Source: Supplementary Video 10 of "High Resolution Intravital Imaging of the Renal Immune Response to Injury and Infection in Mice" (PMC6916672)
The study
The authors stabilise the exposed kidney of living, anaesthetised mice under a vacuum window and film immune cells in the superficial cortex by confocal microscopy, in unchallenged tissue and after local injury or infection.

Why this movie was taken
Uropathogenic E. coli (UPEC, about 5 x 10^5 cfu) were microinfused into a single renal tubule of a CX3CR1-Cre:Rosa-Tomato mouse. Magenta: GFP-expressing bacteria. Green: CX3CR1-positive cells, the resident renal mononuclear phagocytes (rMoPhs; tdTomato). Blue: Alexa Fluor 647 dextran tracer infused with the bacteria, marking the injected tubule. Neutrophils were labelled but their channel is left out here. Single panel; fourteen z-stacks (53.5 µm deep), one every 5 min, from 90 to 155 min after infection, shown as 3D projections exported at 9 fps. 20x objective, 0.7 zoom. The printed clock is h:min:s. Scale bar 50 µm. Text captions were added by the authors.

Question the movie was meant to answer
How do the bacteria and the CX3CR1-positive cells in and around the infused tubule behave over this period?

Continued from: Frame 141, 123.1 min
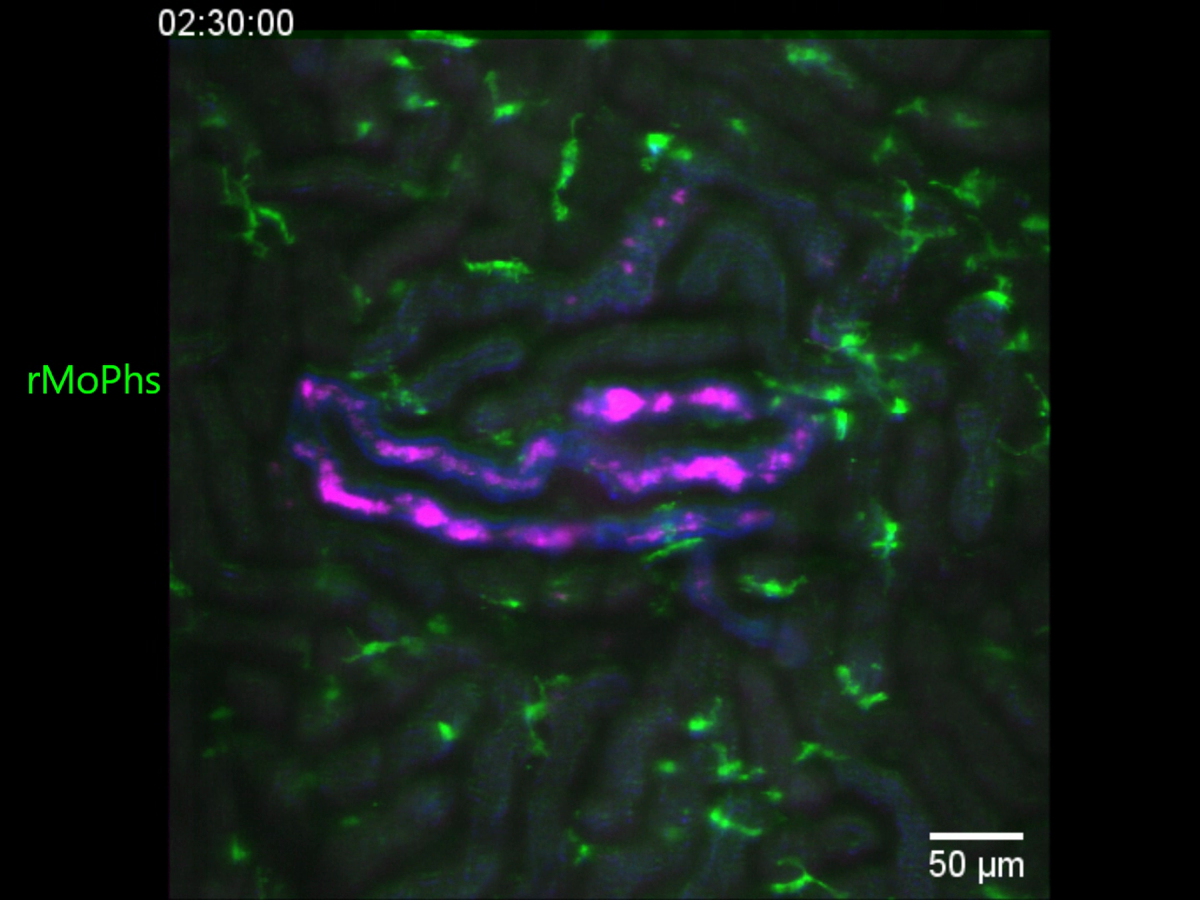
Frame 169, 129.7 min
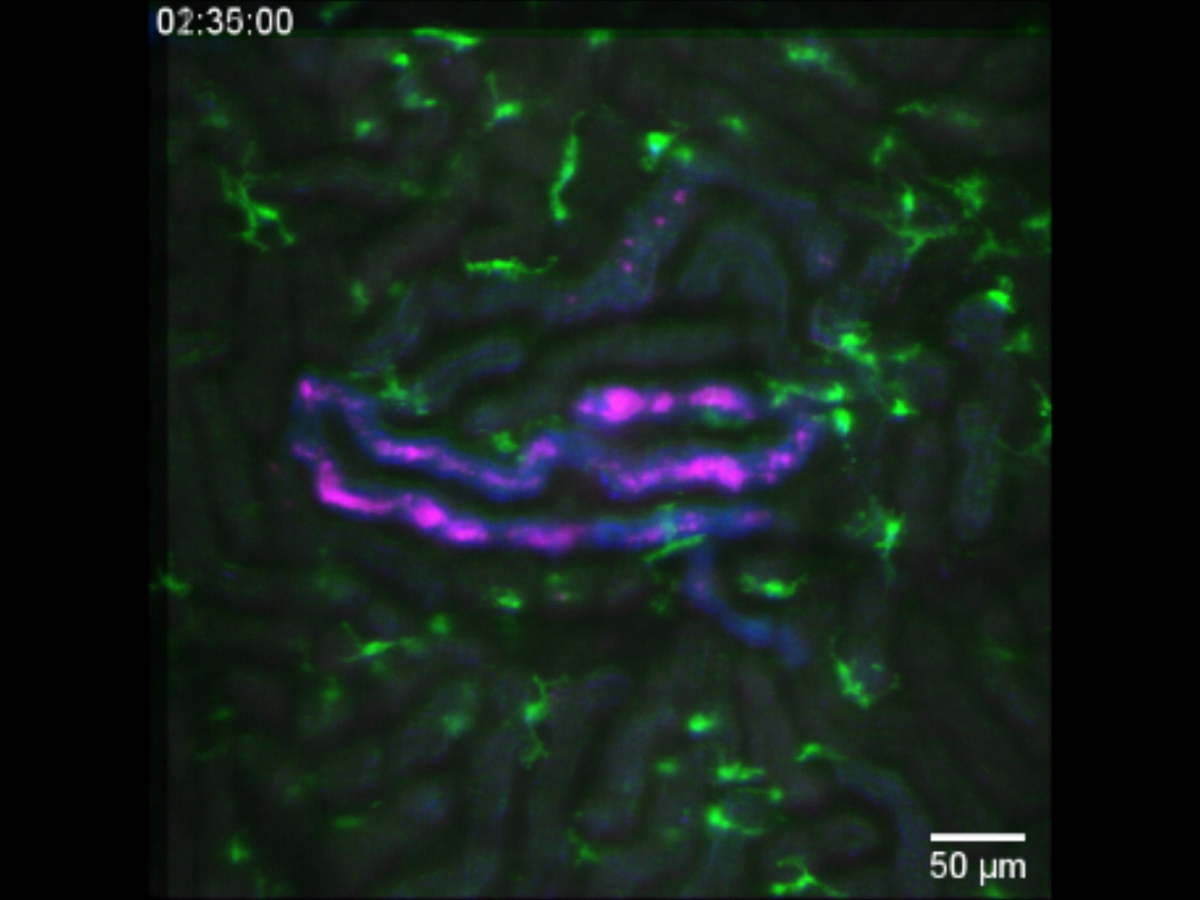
The rMoPhs continue to change shape without moving off, and this five-minute step (clock 2:30 to 2:35) again shows arms being short-lived. Well below the nephron, the compact cell that had been lengthening an upward arm now draws it back, leaving a rounded body, and the phagocyte beneath the side limb pulls in its lateral foot and becomes more upright. Another compact cell in that region turns abruptly dim and diffuse, probably by flattening or a slight change in depth. Rapid extension and withdrawal fits surveillance better than directed migration, and no cells gather at the infected loops.

The UPEC brighten by a further eighth at 2:35 within the same nephron boundaries, so build-up continues to the last time point. Their final dimming, with stronger dextran in the lower side limb, coincides with a dissolve between images, so it cannot be read as bacterial killing, washout or fresh filtrate flow. The fine process reappearing on the elongated cell is equally uncertain. Up to 2:35, the infection is dense and mainly within this nephron, with no clear uptake by rMoPhs.

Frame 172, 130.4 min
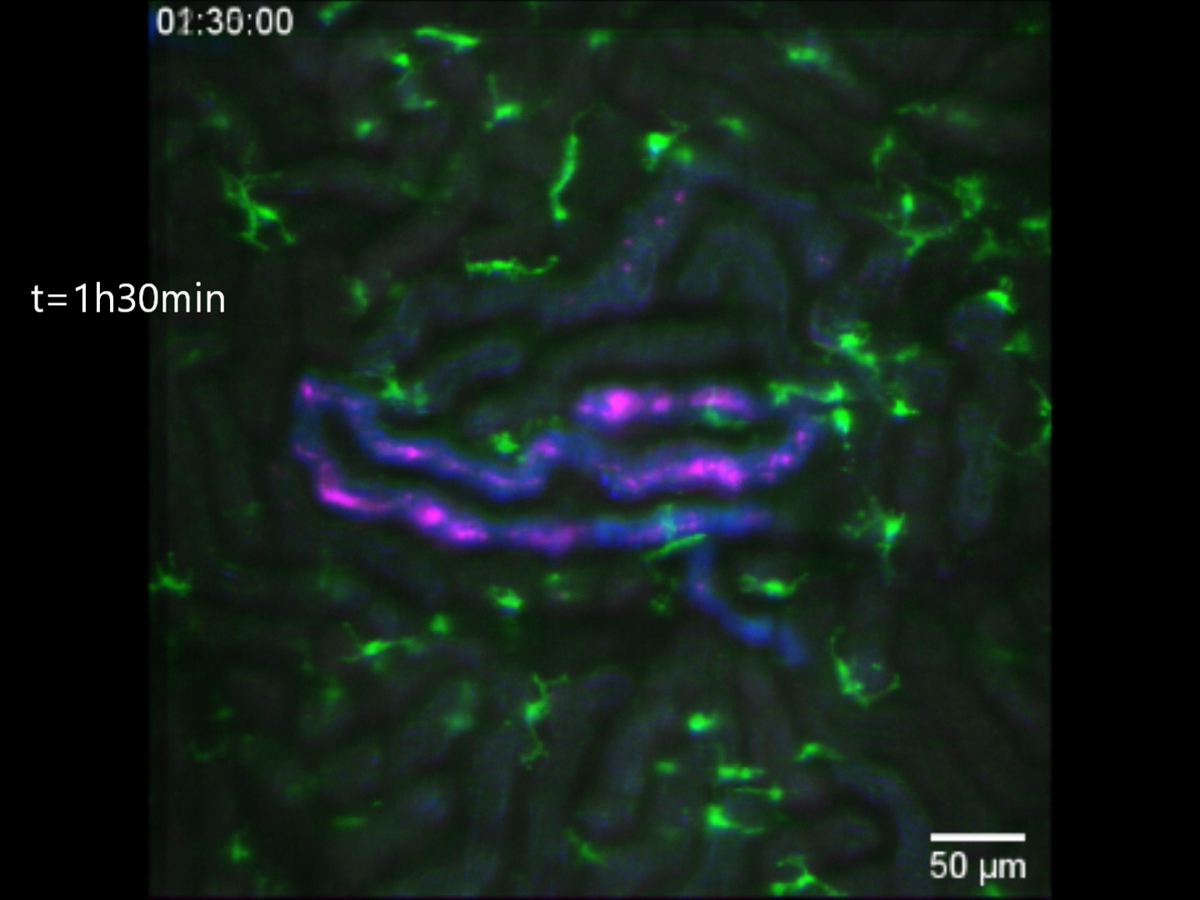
The tissue has not gone through a new step here: the movie dissolves back to its opening time point, so the thinning of the UPEC signal is the earlier, lighter infection reappearing, not killing or washout. The caption reads 1h30min and the clock digits are still blended, so the last and first states are partly superimposed.

That overlap allows a useful comparison across 65 min. As the early image takes over, bacterial streaks along the middle and lower limbs become thinner and more punctate while keeping their positions, which supports build-up in place by retained bacteria. Dextran stands out more in the early state, especially in the side limb, so the tracer declined later, and unevenly, as clearance or epithelial processing would do more readily than uniform bleaching. Most rMoPh bodies nearly coincide and differ mainly in their processes, including the tip of the elongated cell. Several beside the nephron do not: the compact cells in the hollow of the middle limb and just below the lower limb return whole and bright as the early image enters. The network's layout therefore persisted as UPEC signal rose, but not every cell within it.

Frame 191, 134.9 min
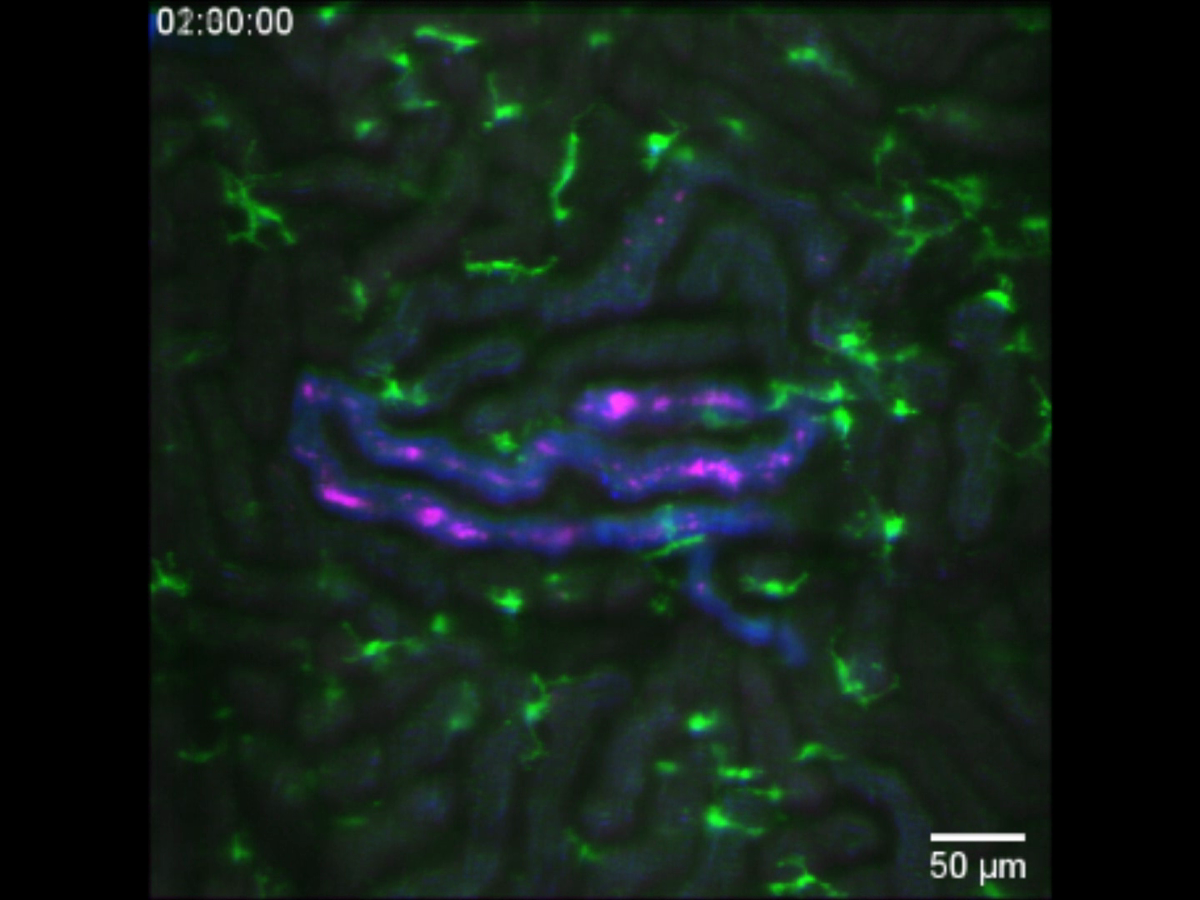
The infection makes no dateable progress here. The opening state, clock 1:30, is held almost throughout, and the final frame begins to mix in a later image, with its clock digits superimposed.

Now clear of the 2:35 overlay, the early UPEC population appears as discrete short streaks and puncta within the width of the dextran-marked tubule. The clump at the turn into the lower limb is a compact streak, where the late image had extended it along the limb. This supports retained bacteria growing from existing foci, though brighter GFP per bacterium would look similar. Their position within the dextran band fits a luminal or epithelial location, but a projection cannot separate these.

The rMoPhs hold their shapes until that final mixture, when a branched cell beyond the infected loops looks more compact and a thin profile shows in distant cortex. These differences fit the sampling seen before, but cannot be timed, and no cells gather at the nephron.

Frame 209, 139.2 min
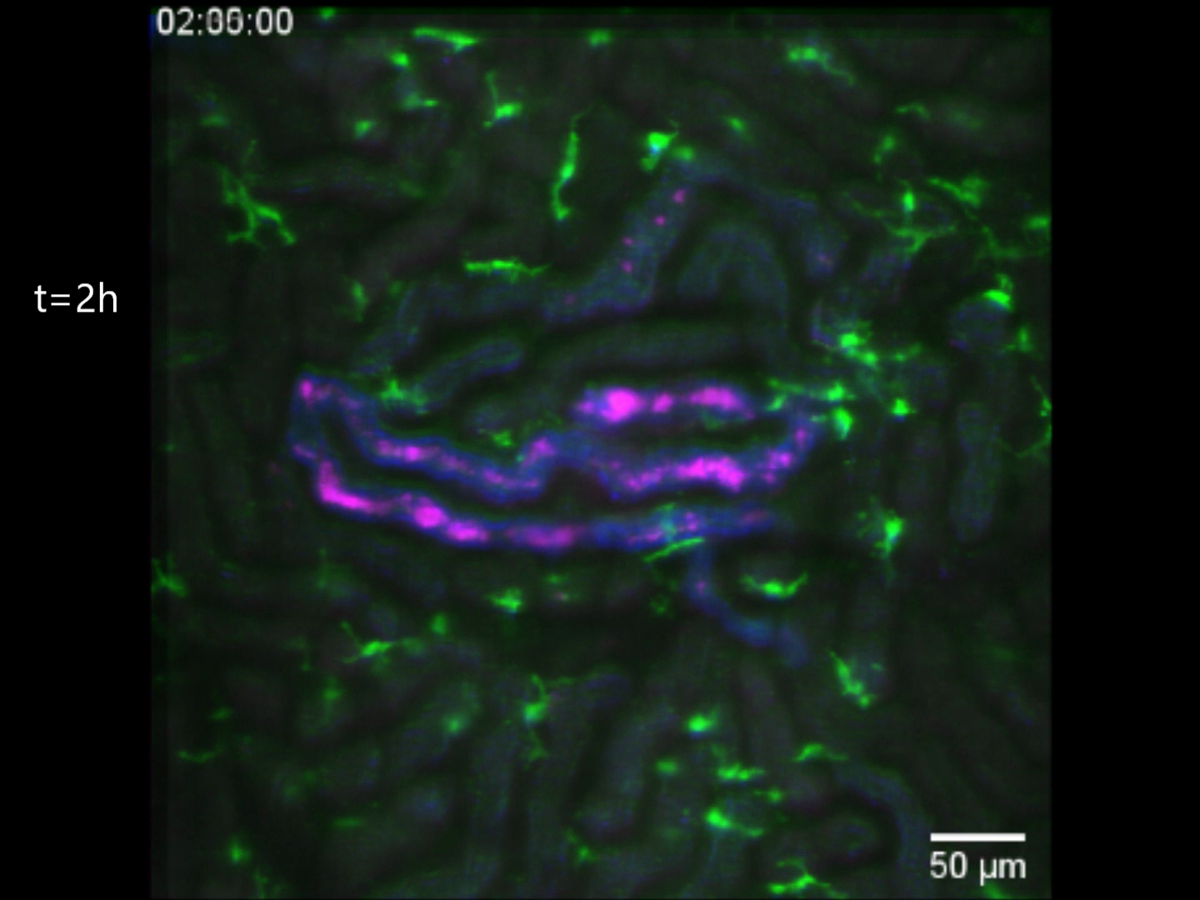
The UPEC build-up is shown again as a comparison of time points rather than as new progress: the 2:00 state is held, then starts to blend into 2:35 in the last frame. The later image thickens the clump at the turn into the lower limb and extends it back toward the bend. It also adds signal near the lower limb's far end and brightens the fixed row of puncta in the fainter upper segment. Thirty-five minutes would allow one or two UPEC divisions, so growth from retained foci remains plausible, though more GFP per bacterium could contribute. The bacteria still follow the tubule's course, with no clear interstitial spread.

Dextran weakens in the side limb as the later image enters, consistent with tracer clearance or bleaching. The rMoPhs keep their positions. The small cell between infected loops becomes fainter and more broken, and the one beneath the side limb loses its lateral foot, repeating changes already seen. No recruitment accompanies the heavier bacterial load.

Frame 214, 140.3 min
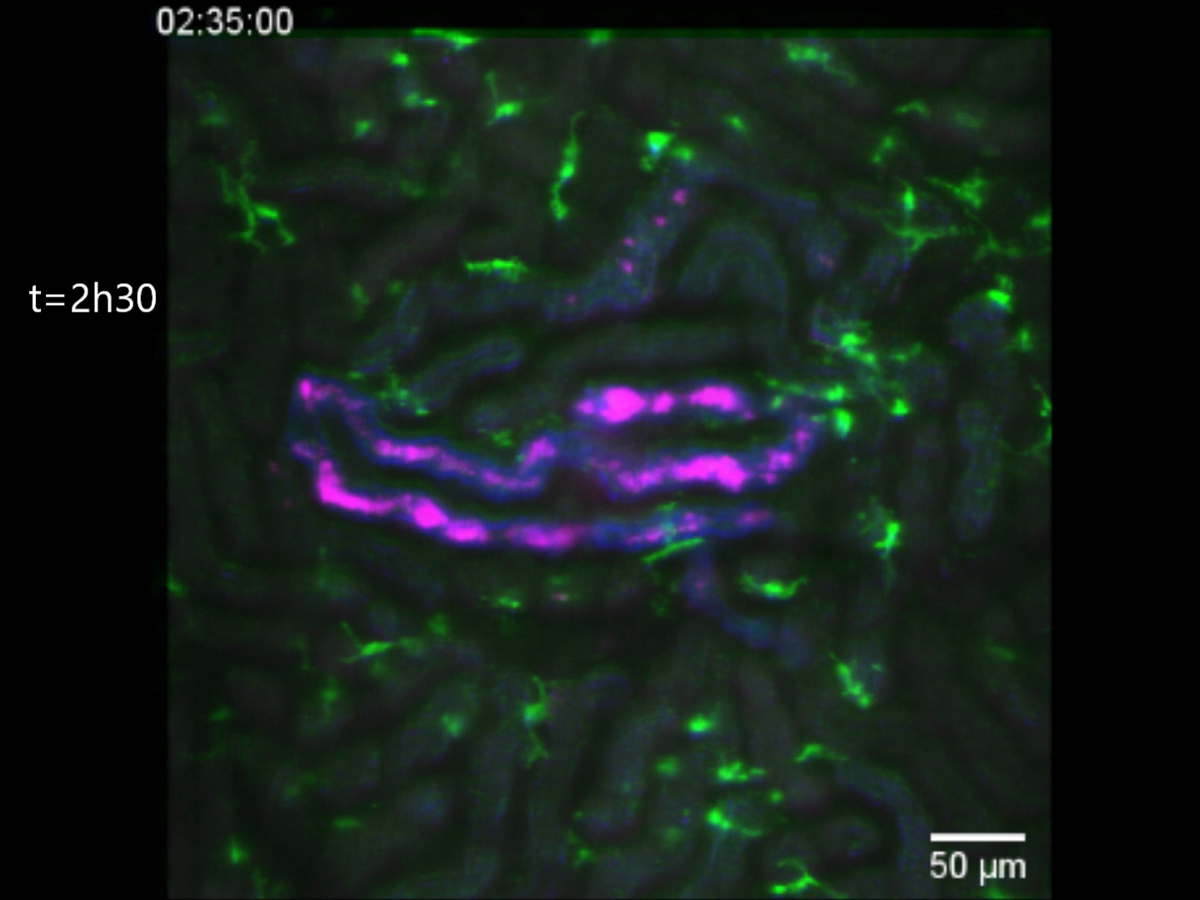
The UPEC population now stands in its final state, as the blend from 2:00 to 2:35 completes; the clock reads 2:35 although the caption says 2h30. Without the earlier image mixed in, bacteria form nearly continuous stretches along the middle and lower limbs, and the far end of the lower limb is brighter. The signal has roughly doubled over these 35 real minutes. The fixed row of puncta in the fainter upper segment stays put. This again favours growth of retained bacteria within the nephron, without excluding brighter GFP per cell.

Faint bacterial puncta just outside the bend into the lower limb are now easier to see. They were already present at 2:00 at the same places and brighten about as much as the clumps inside the loops. That fits small retained groups, in an adjoining or deeper stretch of tubule or in the wall, better than bacteria newly escaping, though their compartment is unknown.

The rMoPhs remain anchored: the cell beside the upper bend looks more fragmented and the one below the nephron thinner, but none gather. A cell at the tissue edge is partly lost because the aligned field shifts, not because it migrated.

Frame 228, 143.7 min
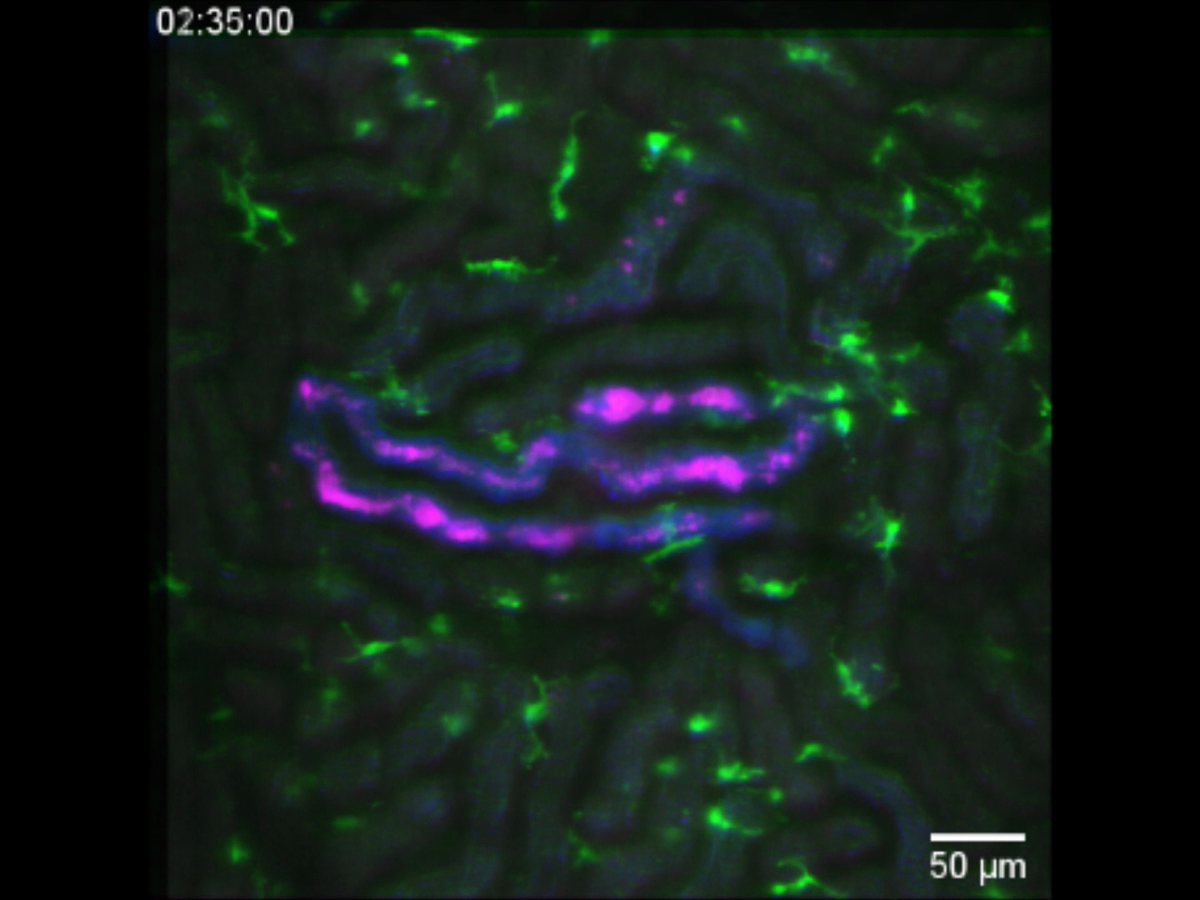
The infection and the phagocyte network make no real progress here: the 2:35 state is held, and only at the end does another image, probably an earlier one, begin to mix in. The slight dimming of the UPEC streaks and the stronger dextran in the side limb therefore do not show bacterial killing, washout or renewed tracer delivery. They match the earlier tissue state, when fewer or dimmer bacteria occupied the same loops and more tracer remained.

The faint bacterial puncta outside the bend persist only because the same image is held, so this adds no evidence for escape from the tubule. The rMoPhs keep their positions and arms, including the cell lying against the lower infected limb. As the incoming image extends the field, more of the phagocyte at the tissue edge returns at the same site, supporting the earlier reading that it was cropped rather than migrating.

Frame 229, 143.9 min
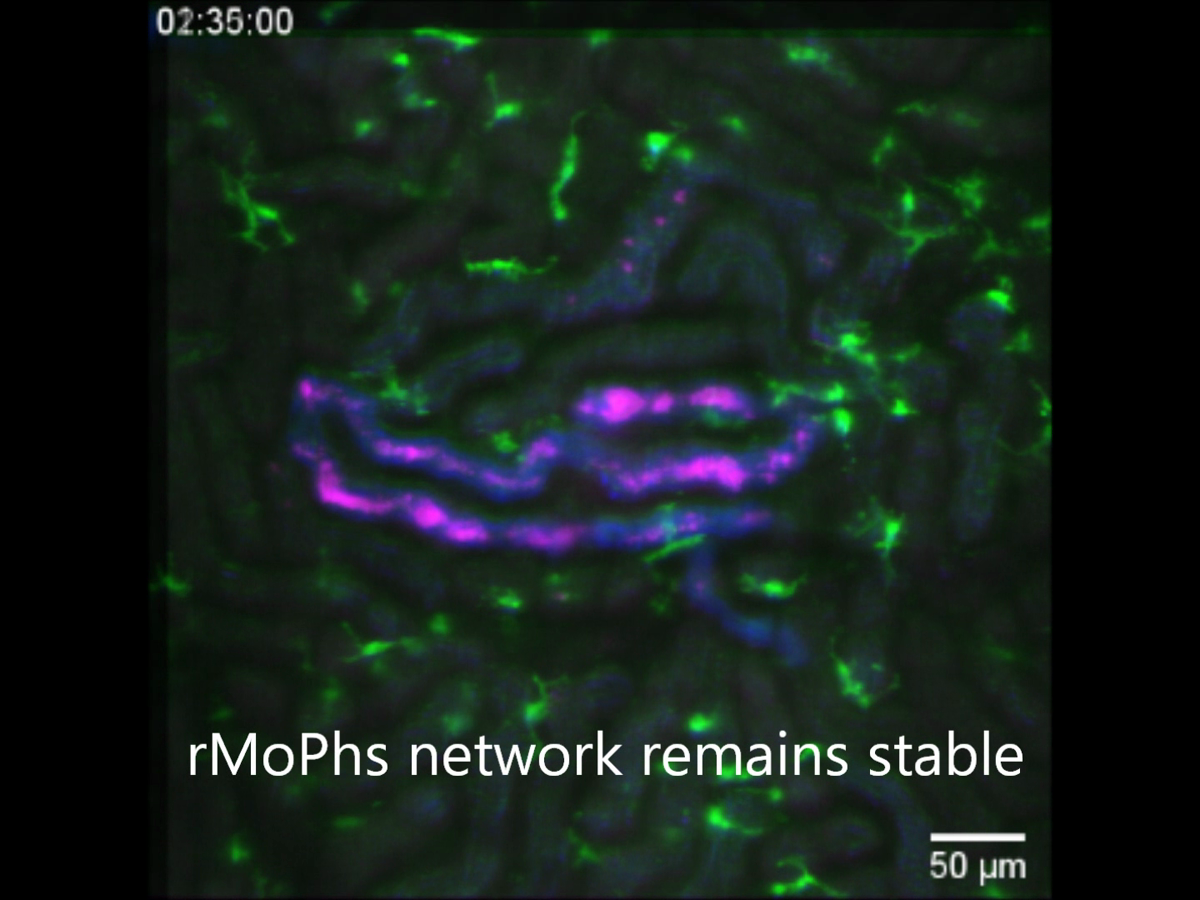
The tissue itself has not changed: the same 2:35 state is still shown, with only traces of an earlier image mixed in, so neither the UPEC nor the phagocytes make real progress here.

What is new is the authors' own conclusion, that the rMoPh network remains stable. The earlier time points support this for layout: most bodies near and far from the infected loops stayed at their sites over 65 min while the bacterial signal rose, and none gathered at the nephron. It does not mean that the cells were still, because their processes were repeatedly extended and withdrawn. Nor were all cells preserved: several beside the infected loops faded or broke into fragments.

Stability also does not show that they ignored the infection. Resident phagocytes can release cytokines and chemokines without moving, and this movie reports only their shape and place. The tubule wall probably limits their direct contact with luminal UPEC. The mobile arm of the response is out of view here: in the companion recording of this same field, neutrophils do collect along the infected tubule.

